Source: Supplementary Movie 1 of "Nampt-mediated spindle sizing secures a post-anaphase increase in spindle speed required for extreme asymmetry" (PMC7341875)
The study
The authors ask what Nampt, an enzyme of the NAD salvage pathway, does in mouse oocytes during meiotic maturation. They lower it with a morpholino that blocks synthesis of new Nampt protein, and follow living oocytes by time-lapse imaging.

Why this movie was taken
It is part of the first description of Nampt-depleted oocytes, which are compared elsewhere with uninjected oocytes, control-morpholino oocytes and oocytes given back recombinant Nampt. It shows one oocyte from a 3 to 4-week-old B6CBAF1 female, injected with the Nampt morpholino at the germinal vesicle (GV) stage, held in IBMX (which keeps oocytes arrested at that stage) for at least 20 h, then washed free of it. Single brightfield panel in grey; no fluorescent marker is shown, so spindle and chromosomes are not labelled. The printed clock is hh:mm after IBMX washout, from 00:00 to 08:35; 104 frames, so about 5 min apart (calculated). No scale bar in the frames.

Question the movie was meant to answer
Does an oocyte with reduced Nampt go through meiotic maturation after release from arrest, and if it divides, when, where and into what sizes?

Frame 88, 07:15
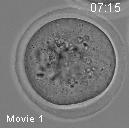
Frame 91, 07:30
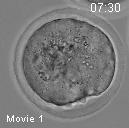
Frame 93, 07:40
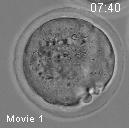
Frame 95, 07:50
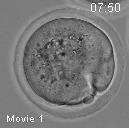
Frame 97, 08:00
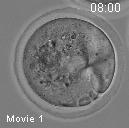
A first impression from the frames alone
Large polar body cut by a one-sided furrow with no preceding local bud. Seen: one sector of cortex flattens at 07:15, notches by 07:30 and becomes a deep cleft. The opposite cortex shows only slight, reversible steps until it indents sharply around 08:10. No local bud rises first. The cap that separates is about 60% of the original diameter long and about a quarter deep. Known: in other mouse oocytes the anaphase spindle pushes out a protrusion before the furrow tightens, and failure of that push can give large polar bodies. Off-centre, angled spindles can furrow one side only (PMC6168559). Inference: a tilted or long spindle signals to the nearer cortex first, so the ring closes deep in the cell. The size fault may arise in anaphase rather than in earlier migration.

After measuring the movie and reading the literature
One-sided cleft cuts off a large polar body
In this mouse egg cell with lowered Nampt, one side of the surface folds in about 45 minutes before the other side cuts in, with no narrow bud seen first, and an oversized polar body is cut off; the source paper already describes and explains this route.

A mouse oocyte normally loses little cytoplasm when it divides, because the anaphase spindle pushes a narrow bud out of the surface and the furrow pinches at its base. The first reader saw one Nampt-depleted oocyte divide without such a bud, by a cleft from one side. The cause cannot be tested in this movie: spindle and myosin are unlabelled and there is one focal plane.

The shape sequence itself holds. The outline is a steady circle until 07:10; at 07:15 one sector lies 4.9 px inside the circle (radius 44.9 px), and by 07:35 8.8 px. The local notch on that side passes 3 px at 07:25; the far side passes 3 px at 08:10, 45 min later. The future polar-body cap moves outward by only about 3% of the radius, broadly, in the same 5-min step as the flattening. The body cut off is 0.59-0.62 of the oocyte diameter, over the authors' limit of 0.50. Against a strictly one-sided reading, a 1-2 px far step is present early and a faint band crosses the face; the furrow is strongly unequal, not shown to be one-sided in three dimensions.

Of three Nampt-depleted oocytes that can be followed, two behave this way. In Movie 7 the near notch passes 3 px at +10 min and the far one at +50, with a labelled, obliquely placed long spindle. Movie 5 goes against it: its two sides notch about 5 min apart and still cut off a large bulge, so a one-sided start is not required for a large polar body. The one control that can be followed makes a narrow bud within 5 min; my automatic bud tracing failed on it, so that comparison is by eye.

The source paper reports the phenomenon. Fig. 5g labels "unilateral furrowing in the absence of a clear protrusion" and also marks the late opposite side; the text places ingression on the side closer to the midzone; Fig. 7f counts single furrowing sites after Mos depletion. Earlier migration is unchanged and the authors blame slow anaphase movement. The group's earlier paper, PMC6168559, shows off-centre tilted spindles in untreated oocytes furrowing only the near cortex.

The reader's interpretation is partly supported: near-side-first and a fault in anaphase match the paper, but tilt is unseen here and the authors argue against spindle length as the direct cause. What remains is a measured delay and a small early far step in two oocytes, too little to count as a new finding.

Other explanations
1. A symmetric ring seen obliquely or out of focus: 0.1 as a full explanation, likelier as a contribution. For: pale band across the face from frame 92 and far step from frame 89; similar small far step in Movie 7. Against: at the same focus, 5 px against 1-2 px, and the same asymmetry in Movie 7 with its spindle lengthwise in the image.
2. A longer spindle places the midzone deeper (the reviewer's rival): 0.25 as a contributor. For: spindles are longer after depletion, and mean spindle centre is slightly but not significantly deeper at anaphase onset. Against: no length-height correlation, furrows often nearer the leading pole. Not testable here.
3. An off-centre or tilted spindle unrelated to Nampt: 0.15. For: untreated oocytes with such spindles furrow the near side only, and early (n = 11). Against: over 90% of controls use protrusion. One oocyte cannot decide.
4. Drift or focus jump: below 0.02. Against: baseline stable within about 1.1 px over frames 78-87; change local and lasting.

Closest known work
PMC7341875 (source; opened): same phenotype, treatment and mechanism. This oocyte's furrow is not described separately there; Movie 7, the authors' own example, shows the same late second side.
PMC6168559 (opened): in untreated oocytes, off-centre non-perpendicular spindles furrow the nearby cortex and not the distal side, about 10 min earlier; central spindles furrow both sides; migration without protrusion gives larger PBs. Same geometry and outcome; no Nampt.
Left as new: only a measured delay (45 min here, 40 min in Movie 7) and a small early far-side step; neither changes the explanation.
PMC8590097 (Nampt reduction in oocytes) and PMC3179692 (polar body mechanics): search openings only, not opened.

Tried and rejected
Repeated or spliced frames: none. Drift: excluded by the stable baseline. Automatic bud height in controls failed: the ray tracer lost or only partly followed the bud in Movie 4, and radial edges were confused by the halo and internal structures. The absence of a bud here and its presence in controls therefore rest on viewing. The tracer bridges deep clefts, so depths there (frames 93-98; later frames of Movies 5 and 7) are not used beyond timing of first notches. That one-sidedness is needed for a large PB: rejected by Movie 5. Volume not estimated: single plane, no scale bar. Spindle tilt cannot be read here.

